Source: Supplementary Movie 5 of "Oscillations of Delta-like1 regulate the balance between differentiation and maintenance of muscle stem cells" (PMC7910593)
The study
The authors use luciferase fused to Dll1 to follow Dll1 protein over time in living mouse muscle stem cells, alone or touching each other, and compare genotypes.

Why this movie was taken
It shows contacting stem cells on a cultured single myofiber from a TxDll1f/type2 mouse (Pax7-IRESCreERT2; Dll1type2/flox, tamoxifen-treated). In the type2 allele a Dll1-luciferase cDNA is inserted in the first exon of Dll1, which lengthens the transcript and adds about 0.1 h to transcription time; the same allele supplies the luminescent signal. Left: bioluminescence (white, brighter means more Dll1-luciferase; 9 min exposure). Right: bright field of the same field (30 ms exposure), with the myofiber and attached cells. Green arrows mark the two tracked cells. Fibers were cultured about 42 h before two-cell colonies were imaged. One image every 10 min; printed clock is h:min, 00:00 to 21:50. No scale bar in the frames.

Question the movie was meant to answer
How does the Dll1-luciferase signal behave over time in each of two touching cells carrying this allele?

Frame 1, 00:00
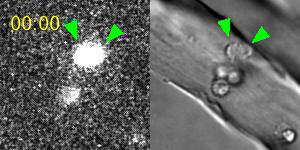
These are activated muscle stem cells sitting on the myofiber that houses them, about 42 h into culture, when such cells have typically left quiescence and begun dividing. Dll1 on one cell binds Notch on its neighbour, and Notch signalling induces Hes1, a repressor that shuts off its own gene and Dll1. In other work, this delayed feedback, with short-lived mRNA and protein, makes Dll1 oscillate every 2–3 h in activated stem cells, while MyoD directly switches on Dll1 (PMC8376015). In touching cells, each cell's Dll1 also feeds into its partner's Notch pathway, so the timing of production matters. Tamoxifen should have deleted the floxed copy in Pax7-expressing cells, leaving type2, whose longer transcript makes each round of Dll1 production about 0.1 h late. The movie tests whether coupled cells still pulse with that small delay.

At the start the marked pair lies in contact near the fiber's edge and holds abundant Dll1-luciferase; their light merges into one saturated patch, so each cell's share cannot be read. A separate rounded cell nearby gives a weaker signal, and a distant cell is fainter still, so Dll1 levels differ widely between cells on one fiber. Two blurred round bodies next to the separate cell lie out of focus and give no signal of their own, so they may be loose material rather than attached stem cells. A single time point cannot distinguish a pulse peak from sustained expression.

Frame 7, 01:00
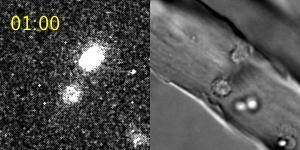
The touching pair keeps Dll1-luciferase high for the whole hour and stays in contact, so each cell can keep presenting ligand to its partner's Notch. If the fusion protein turns over within tens of minutes, as reported for Dll1 in other work, light this strong implies continued synthesis. The cells swing slowly round each other, and their shared patch tilts with them. The patch looks larger only in the first image, whose whole background is also brighter; from 00:30 its extent is nearly constant, so no fall in Dll1 needs to be assumed. A dip at 00:40 coincides with loose bodies lying over the pair and is gone ten minutes later. No other trough is visible, but an hour is less than half of a typical cycle, and saturation would hide shallow changes.

The separate single cell holds its place and its weaker signal rises slightly. The bright round bodies drift across the pair and then past the separate cell toward the opposite fiber edge without detectable luminescence, so they are probably loose debris or dying cells that can briefly block light from cells beneath.

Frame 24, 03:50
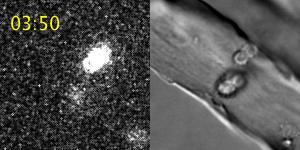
The touching pair goes on making Dll1-luciferase, with no clear trough in its combined light over nearly three hours, long enough for about one typical cycle. If anything its light swells a little around 02:30–03:00 and then returns. That fits steady expression: in other mouse tissues carrying this allele, the added delay is reported to damp Dll1 oscillations in coupled cells. It does not prove it, because saturation could hide a shallow pulse and out-of-phase pulses could cancel in the sum. The two cells are now distinct rounded bodies sharing a contact, and their patch has lengthened slightly along the pair's axis.

The separate cell lowers its Dll1 by about two-fifths, falling steadily from about 01:10 and clearly from 02:00, so its synthesis no longer keeps pace with turnover. This could be a slow downswing or a lasting decline. The lobed debris reaches it only from about 03:30, so shading cannot explain the earlier loss.

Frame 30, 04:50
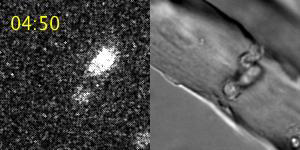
The touching pair begins to lose Dll1-luciferase, so synthesis is probably slipping below turnover, although the cells stay in contact and can still present ligand to each other's Notch. The saturated core of their patch shrinks by about a quarter and the faint light around it weakens too, which saturation cannot disguise. The lobed debris lies against the lower cell at 04:50 and could block some of its light, but the decline is already under way at 04:20–04:30, including when the debris is beside the other cell. This is a gradual slope rather than a deep trough; after nearly five hours, about two typical cycles, large in-phase pulses look unlikely.

The separate cell is uncovered from about 04:10 as the debris slides off it, revealing a rounded, granular cell whose Dll1 signal stays low. Shading was therefore not hiding strong expression; weak synthesis probably now roughly balances turnover, with no clear rebound. That steadiness also argues that the pair's fall is its own rather than a loss of light across the field. The debris passes in and out of focus without luminescence, supporting loosely floating material rather than Dll1-expressing cells.

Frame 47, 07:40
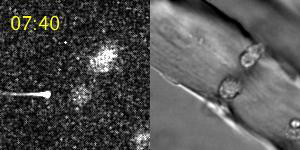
The touching pair goes on losing Dll1-luciferase in two steps. Its light slides until about 06:00, when the saturated core is roughly a third of its size at 03:00–03:30, recovers slightly and holds until about 07:00, then falls again and is clearly grainier by 07:40. Synthesis has probably fallen below turnover, whether through less transcription or stronger Hes1 repression. The cells remain in contact, and their light still far exceeds the separate cell's, so this is a partial fall rather than a switch-off. The pause around 06:20–07:00 could be a weak pulse riding on the decline, but one small bump does not make a 2–3 h rhythm.

The lobed debris covers the inner cell briefly around 05:00, leaves the pair by 05:20 and reaches the opposite fiber edge by about 06:40, so shading cannot explain the lasting loss. Nor is substrate loss likely, because the separate cell stays weak but roughly steady and the distant cell, though near the field's limit, brightens around 06:00–06:30 and keeps its signal. The intense streak at 07:40 is probably a cosmic-ray hit, not Dll1.

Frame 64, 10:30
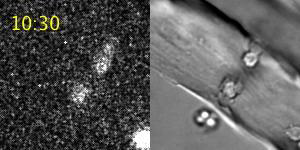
The touching pair lets its Dll1-luciferase fall by a further two-fifths or so until about 09:10–09:30, and then levels off. With saturation gone, the partners can be compared. The inner partner falls furthest and is slightly dimmer than its neighbour at 08:20–09:20; it then recovers by nearly half and leads by 10:20, while the outer cell stays almost flat. Synthesis in the inner cell has therefore probably picked up again without a matching rise in its partner. The combined light shows a slow decline and plateau, not a regular 2–3 h pulse.

The separate cell raises Dll1 from about 08:20 to a peak near 09:30–09:40, brighter than either partner, and is already fading to their level by 10:30. Its earlier loss was thus reversible. The distant cell climbs from about 08:00 to saturation by about 09:30, so general substrate depletion cannot explain the pair's decline; each cell is probably adjusting Dll1 production independently.

The inner partner becomes rounder and more refractile while the outer one looks paler and spread. This could be a shape or focus change, or preparation for mitosis, but no division is visible.

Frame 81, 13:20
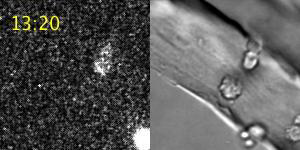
The touching pair slowly rebuilds some Dll1-luciferase, its combined light rising by about a quarter to a broad high at 12:00–12:40 and then easing back. The inner partner drives most of this: it climbs to its maximum around 12:00–12:20 and outshines the outer cell throughout the interval, by roughly half on average. The outer partner rises only modestly around 12:00 and never switches off. A sustained lead by one cell over nearly three hours is not what quick 2–3 h alternation would give. It suggests the two cells run at different Dll1 levels despite their contact, though the outer cell's paler, spread shape may affect how sharply its light is seen.

The separate cell does the opposite: its Dll1 fades steadily through the interval and is barely above background by 13:20. Debris brushes past it, but the signal stays low after the debris clears by 12:50. With a short-lived protein, so large a loss in about three hours implies little new synthesis. Together with the rise from 08:20 this makes one slow pulse in a cell without a touching partner.

The inner partner becomes oval while staying in contact; no division is visible.

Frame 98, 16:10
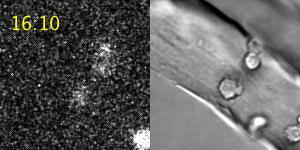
The touching pair keeps making Dll1-luciferase, but synthesis now seems to fall slightly behind turnover. Its combined light weakens gradually after about 14:00 without a dark trough or a sharp rebound. The partners move in opposite directions: the inner one stays clearly brighter until about 15:30 but loses roughly a third of its peak light by 16:00, while the outer one, weakest around 14:20–15:00, rises until it matches or slightly exceeds its partner by 16:00. This exchange is consistent with mutual repression through Notch, but it unfolded over hours and a single crossover does not establish alternating pulses.

The separate cell reaches its lowest level at about 14:00–14:30 and then switches Dll1 back on, faintly from about 15:00 and clearly by 15:40, so its loss was neither death nor permanent silencing. Its two rises began roughly six and a half hours apart, slower than the typical 2–3 h rhythm. In the paper's movie of an isolated type2 cell, the signal also swings slowly between deep troughs and bright peaks. The cell here becomes smoother and more compact, with a small protrusion, but does not visibly divide.

The distant cell's saturated patch shrinks and turns grainy by 16:10, suggesting its Dll1 is starting to fall. Opposite changes within one field again argue against substrate loss as the sole cause.

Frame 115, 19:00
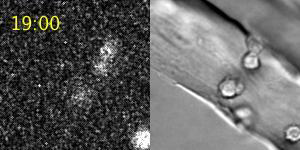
The touching pair recovers some Dll1-luciferase, so synthesis has probably moved slightly ahead of turnover again. Its combined light is weakest around 16:40–17:40, then strengthens from about 18:00, and by 19:00 both partners are brighter, together by about a quarter. This shallow dip and rise, roughly in step, could be a weak, damped pulse or random variation in transcription. Neither partner switches off, and one small swing does not establish a rhythm. The inner partner briefly elongates around 17:40–18:00 and rounds up again, keeping contact without dividing.

The separate cell peaks near 16:30, loses about a third of its light by 18:00, and then edges up again by 19:00, so it now varies over a narrower range than in its earlier rise and fall. Its side protrusion becomes a distinct rounded lobe by 19:00, probably a bleb or attached fragment, though a small adjoining cell cannot be excluded.

The distant cell slowly lowers its Dll1: its saturated core shrinks to well under half of its size at 16:10 while the cell itself stays in view and uncovered. The pair brightens over the same hours, so a shared loss of substrate does not easily explain it.

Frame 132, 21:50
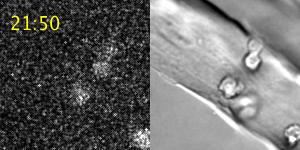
The touching pair again makes Dll1-luciferase more slowly than it is lost, so the rise seen by 19:00 was short-lived. Its light weakens from about 19:40, almost entirely in the outer partner, which leads until about 20:00, then drops to roughly half and stays below the inner one from 20:20. The inner partner barely changes. Both remain detectable and in contact, with no division visible. The lead has now passed between them several times at intervals of two to six hours, too irregular to call alternation.

The separate cell keeps a weak, nearly steady signal and by 21:50 roughly matches the inner partner; a probable cosmic-ray streak disturbs its reading at 21:20. The distant cell continues to dim, faster from about 20:00; bright debris lying over it from about 21:00 may shade the last part. Gradual substrate loss could contribute late, but the separate cell's persistence argues against it as the sole cause.

Over nearly 22 h, the pair shows sustained Dll1 that declines in stages, with slow, unequal changes in the two cells. In the paper's movie of a pair with the Dll1luc indicator allele, one partner brightens and dims about twofold every three hours or so; no such regular, deep pulsing is seen here. That fits oscillations damped by the added delay, although early saturation may hide pulses, and one pair of each kind cannot establish the cause.

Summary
In activated muscle stem cells, Dll1 on one cell activates Notch in its neighbour. Notch then induces Hes1, which represses both itself and Dll1. In other work, this delayed feedback makes Dll1 pulse every 2–3 h; the type2 allele lengthens the delay by about 0.1 h.

The touching pair stayed in contact on the fiber for 21:50 without visibly dividing. It held abundant, image-saturating Dll1-luciferase until about 03:30–04:00, then lost well over half of it by about 09:30, with a pause at 06:20–07:00, probably because synthesis fell below turnover. The pair then kept a moderate level, with a broad rise around 12:00–12:40, a shallow low at 16:40–17:40, a partial recovery by 19:00 and a weaker signal from about 20:00.

The separate cell behaved differently: its Dll1 fell by about two-fifths between 01:10 and 03:50, rose from 08:20 to a peak near 09:40, faded almost to background by 14:00–14:30, returned to a smaller peak near 16:30, and then stayed weak. The distant cell rose to saturation by about 09:30 and declined gradually from about 15:40. Dll1 production therefore varied from cell to cell on one fiber.

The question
The movie answers this partly. Each touching cell kept Dll1-luciferase detectable once the two could be told apart, with a staged decline and slow, unequal changes rather than regular, deep 2–3 h pulses. The high plateau (00:00–04:00), the stepwise fall (04:00–09:30) and the shallow low and recovery (16:40–19:00) show this best. The inner partner led clearly from about 10:20 to 15:30, the outer one slightly at 16:00–17:20 and clearly at 18:50–20:00, and the inner one again from 20:20. These differences exceed the noise, but their timing is too irregular to establish alternation.

In the paper's pair with the Dll1luc indicator allele, one partner rose and fell about twofold every three hours or so, which makes the lack of regular pulses here more telling. This fits oscillations damped by the added delay. However, early saturation and overlap hide each cell's pulses, later signals are noisy, and one pair of each kind cannot establish the cause.

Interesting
1. The separate cell nearly switched Dll1 off and then on again, with rises about six and a half hours apart (08:20 and 15:00). The paper's isolated type2 cell also showed slow swings between deep troughs and bright peaks. Without a touching partner, Dll1 may vary through slow transcriptional bursts or cell-autonomous Hes1 feedback. I am fairly sure of the changes, but not of any rhythm. Many isolated type2 and control cells could be recorded with Hes1 or MyoD reporters.

2. The distant cell's Dll1 rose to saturation as the pair's fell (08:00–09:30). This suggests each cell's state sets its level, perhaps through differences in MyoD or commitment. I am confident of the divergence, but not its cause. Staining for Pax7, MyoD and myogenin after imaging, beside a constitutive luciferase control, would test this.

3. The inner partner became rounder and more refractile than the outer one by 10:30 and largely stayed so, without dividing, at about the time it took the lead in Dll1. Weaker adhesion, stress, cell-cycle arrest or focus could explain the change in shape; I am unsure which, or whether it is linked to Dll1. Cell-cycle and viability reporters with focal stacks, compared with wild-type pairs, would help distinguish them.

